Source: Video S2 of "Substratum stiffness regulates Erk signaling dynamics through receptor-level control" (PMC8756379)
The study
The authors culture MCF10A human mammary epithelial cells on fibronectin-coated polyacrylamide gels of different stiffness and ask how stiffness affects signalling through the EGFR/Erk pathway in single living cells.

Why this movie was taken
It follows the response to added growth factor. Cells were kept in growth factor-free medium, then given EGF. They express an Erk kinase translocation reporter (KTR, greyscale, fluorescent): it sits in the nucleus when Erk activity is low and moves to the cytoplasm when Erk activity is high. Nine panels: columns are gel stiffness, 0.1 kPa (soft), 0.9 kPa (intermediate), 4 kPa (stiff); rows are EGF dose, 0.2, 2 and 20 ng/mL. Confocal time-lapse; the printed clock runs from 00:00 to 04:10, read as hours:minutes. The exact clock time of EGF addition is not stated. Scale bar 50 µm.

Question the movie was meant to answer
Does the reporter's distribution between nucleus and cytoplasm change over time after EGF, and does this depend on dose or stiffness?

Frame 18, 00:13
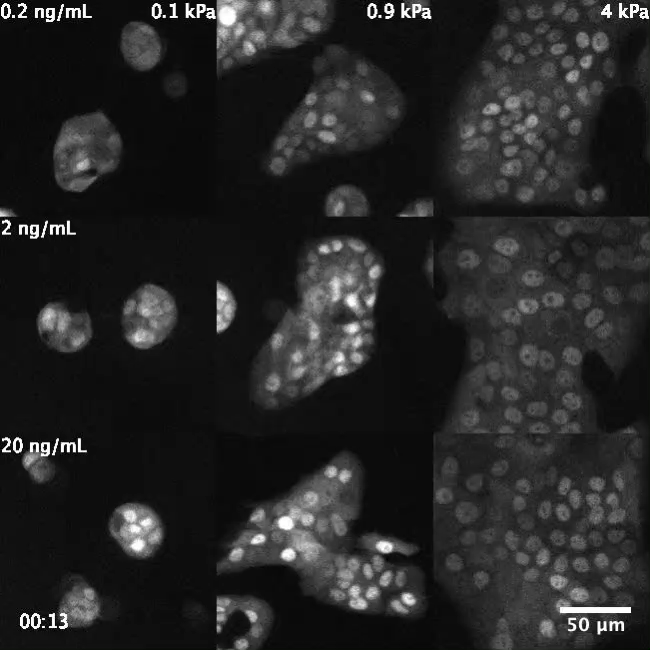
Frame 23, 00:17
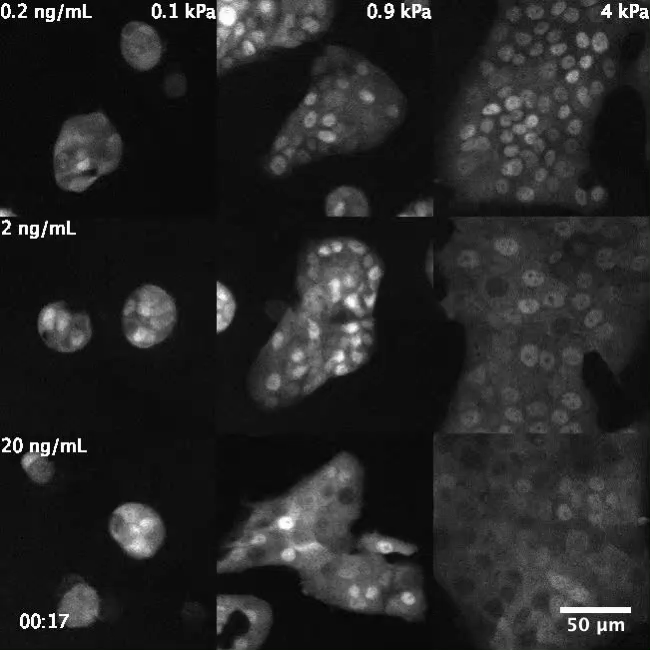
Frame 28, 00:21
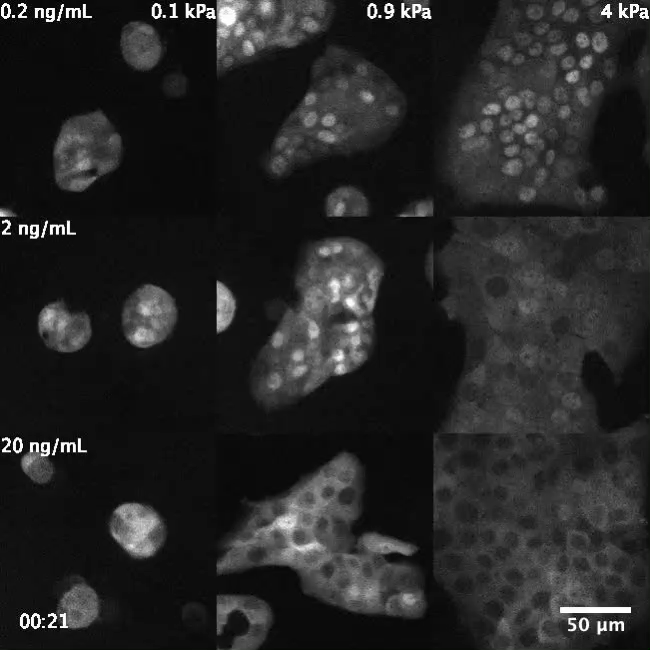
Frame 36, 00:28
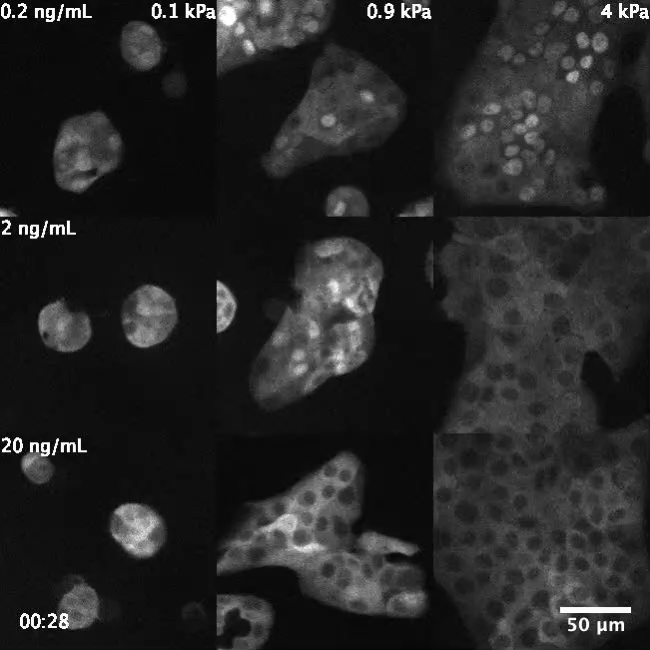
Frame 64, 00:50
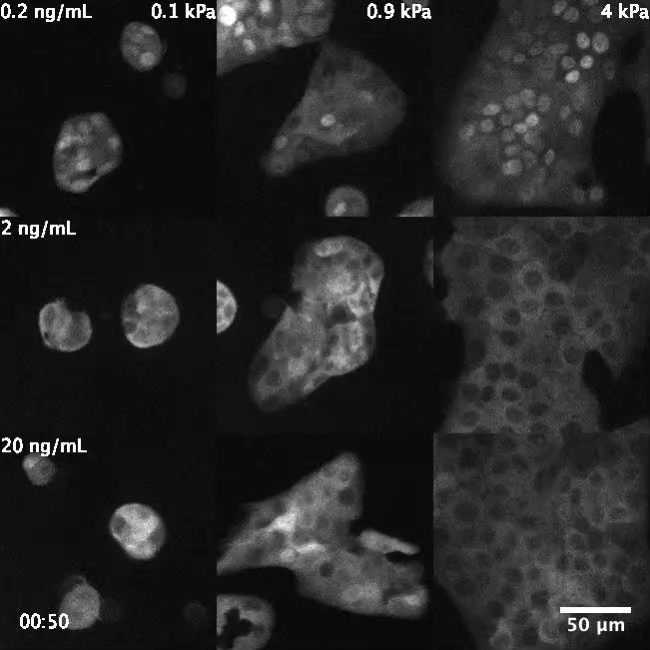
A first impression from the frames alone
Last on, first off: cells slowest to export the KTR tend to be the first to refill their nuclei. Frames: at 20 ng/mL on 0.9 kPa, nuclei still bright at 00:17 lie where the first bright nuclei return at about 01:04 to 01:18. At 2 ng/mL on 4 kPa, a nucleus still bright at 00:20 lies where one of the clearest recovering nuclei stands from about 02:08. The notes treat slow activation and early shutdown as separate kinds of variation. Inference: each cell may keep a stable Erk set-point for hours (receptor number, phosphatase level or a high activation threshold), so one trait sets both delay and duration. An alternative is that abundant reporter both saturates Erk and makes nuclei easier to see on return. Exceptions exist: the spindle cell beside the island and several inner cells at 2 ng/mL on 0.9 kPa faded late but did not recover early.

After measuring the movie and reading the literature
Late-on, early-off cells: mostly brightness and weak response
Some cells that switch on last after a growth signal also switch off first, but no more of them than chance would give once each cell is scaled to its own response; bright or weakly responding cells make the pattern look stronger by eye.

The test that matters came out against the claimed rule: with each cell scaled to its own response, cells last on are not more often first off than chance. They number 3 of 8 at 20 ng/mL on 0.9 kPa (25 nuclei) and 5 of 13 at 2 ng/mL on 4 kPa (40 nuclei), with 2.6 and 4.2 expected; similar numbers run the opposite ways. Pooled rho is 0.00, 95% -0.25 to 0.25, so a weak link remains possible. The tests for cause (receptor, phosphatase, second EGF dose) cannot be run on these movies.

What is seen. Erk pushes the reporter out of the nucleus and lets it return. Several named nuclei really are late then early: the bright upper cell, the one below it, the tip pair more loosely, and the nucleus with nucleolar spots at 4 kPa. Rim nuclei in the 0.9 kPa island are not early, and edge nuclei at 4 kPa are mixed.

By raw brightness, the eye's measure, the pattern is strong (rho 0.91, 0.75), and starting brightness predicts both ends. Brightness is not the whole story: 0.66 and 0.37 remain after removing it. Adding fractional response depth takes 4 kPa to 0.02 but leaves 0.44 at 0.9 kPa, and nadir N/C leaves 0.69 and 0.30. With a fixed drop from each cell's baseline the correlation is moderate and vanishes given nadir depth. Half-response timing gives nothing in either annotated panel, and in 0 of 6 automatic panels; the timing itself is reproducible.

My reading, about 65%: bright nuclei fade last and show first, and shallow responders cross any fixed level late going down and early coming back. Why responses are shallow is untested; at 0.9 kPa part may be optical, since nadir follows brightness there only. Removing nadir may remove real biology too.

In the light-driven movies delay v recovery is weakly positive and not significant (0.30, 19 nuclei; 0.28, 26 nuclei). Response rank does persist over two OptoEGFR pulses (0.77, 19 nuclei, one field), but construct level is unknown.

The paper displays single-cell heatmaps and traces (Figs 2, 4, S2, S4, S5) but tests early v late only between conditions. Ryu 2015 (PMC4670727) already reports that peak size goes with sustained response in PC-12 cells. What is left is a near-zero delay-duration result in these two fields, of low interest.

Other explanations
(1) One stable set-point ties delay to duration: for, named cells a, b, Q, residual 0.44-0.69 at 0.9 kPa, 8 of 12 v 4 of 13; against, top-third counts at chance in both panels, half/half rho about 0, 0 of 6 automatic panels significant. 15%, as a weak effect in the 0.9 kPa field.
(2) Persistent response strength only (an amplitude trait): for, fixed-drop correlations negative in 5 of 6 panels, OptoEGFR rank kept over two pulses (0.77, 19 nuclei; change in pulse 1 v 2, 0.63-0.64); against, 0.2 ng/mL on 4 kPa is +0.37, and optogenetic construct level is unknown. 50%, overlaps with the best explanation.
(3) Reporter load delays export: rho 0.57 (p=0.003) and 0.31 (p=0.05); but recovery v level 0.07 and 0.06, so it cannot tie both ends. 25% for part of the delay.
(4) Optical offset or bright-cell ring contamination: nadir N/C v brightness 0.59 (p=0.002) at 0.9 kPa, 0.03 at 4 kPa. 50% as a contributor at 0.9 kPa; not tested directly.
(5) EGF arrival by edge position: -0.14 and 0.19, ns. 5%.
(6) Wrong identities: named nuclei hardly move. 5% for these.

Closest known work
Nearest: PMC4670727 (opened by passages; Ryu 2015, PC-12, FRET): initial ERK peak amplitude correlates with the sustained response, low initial peaks adapt; its model suggests differing component levels. Same: one response-size trait links early and late phases. Differs: cell type, reporter, peak size rather than onset delay. 
PMC8977056 (opened by passages): HeLa KTRs; some of the brightest cells respond less. Differs: GPCR ligands; no overall correlation with level. 
PMC5130170 (opened by passages): model; EGFR, Ras, Raf, MEK levels drive ERK variability. 
PMC6057930 (opened by passages): sustained EGF gives variable single-cell ERK. 
PMC8756379: source. 
Not opened: PMC6864398, PMC11871455. 
Left as new: only that delay was compared with duration per cell in MCF10A on gels, with a result near zero (95% -0.25 to 0.25).

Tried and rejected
LoG dynamic-programming tracks merged neighbours; replaced by hand annotation; seven doubtful nuclei at 0.9 kPa excluded. First light-movie run counted text and scale bar as nuclei; repeated without. Half-recovery censored for 9 of 40 nuclei at 4 kPa. Log N/C=0.2 keeps -0.38 (p=0.017) given nadir at 4 kPa, 18 of 39 censored; at 0.9 kPa absolute lines keep -0.47 to -0.61 given nadir, -0.28 to -0.38 (ns) once baseline and brightness are added. At 0.2 ng/mL on 4 kPa, smaller responses are later on and later off (-0.39, -0.38), opposite to late-on/early-off. No correction for multiple tests. 0.1 kPa not measured (overlapping nuclei). Earlier label 'artefact' withdrawn, because brightness alone does not remove the raw link. Cannot be run: EGFR/DUSP staining, nuclear marker, second EGF dose.

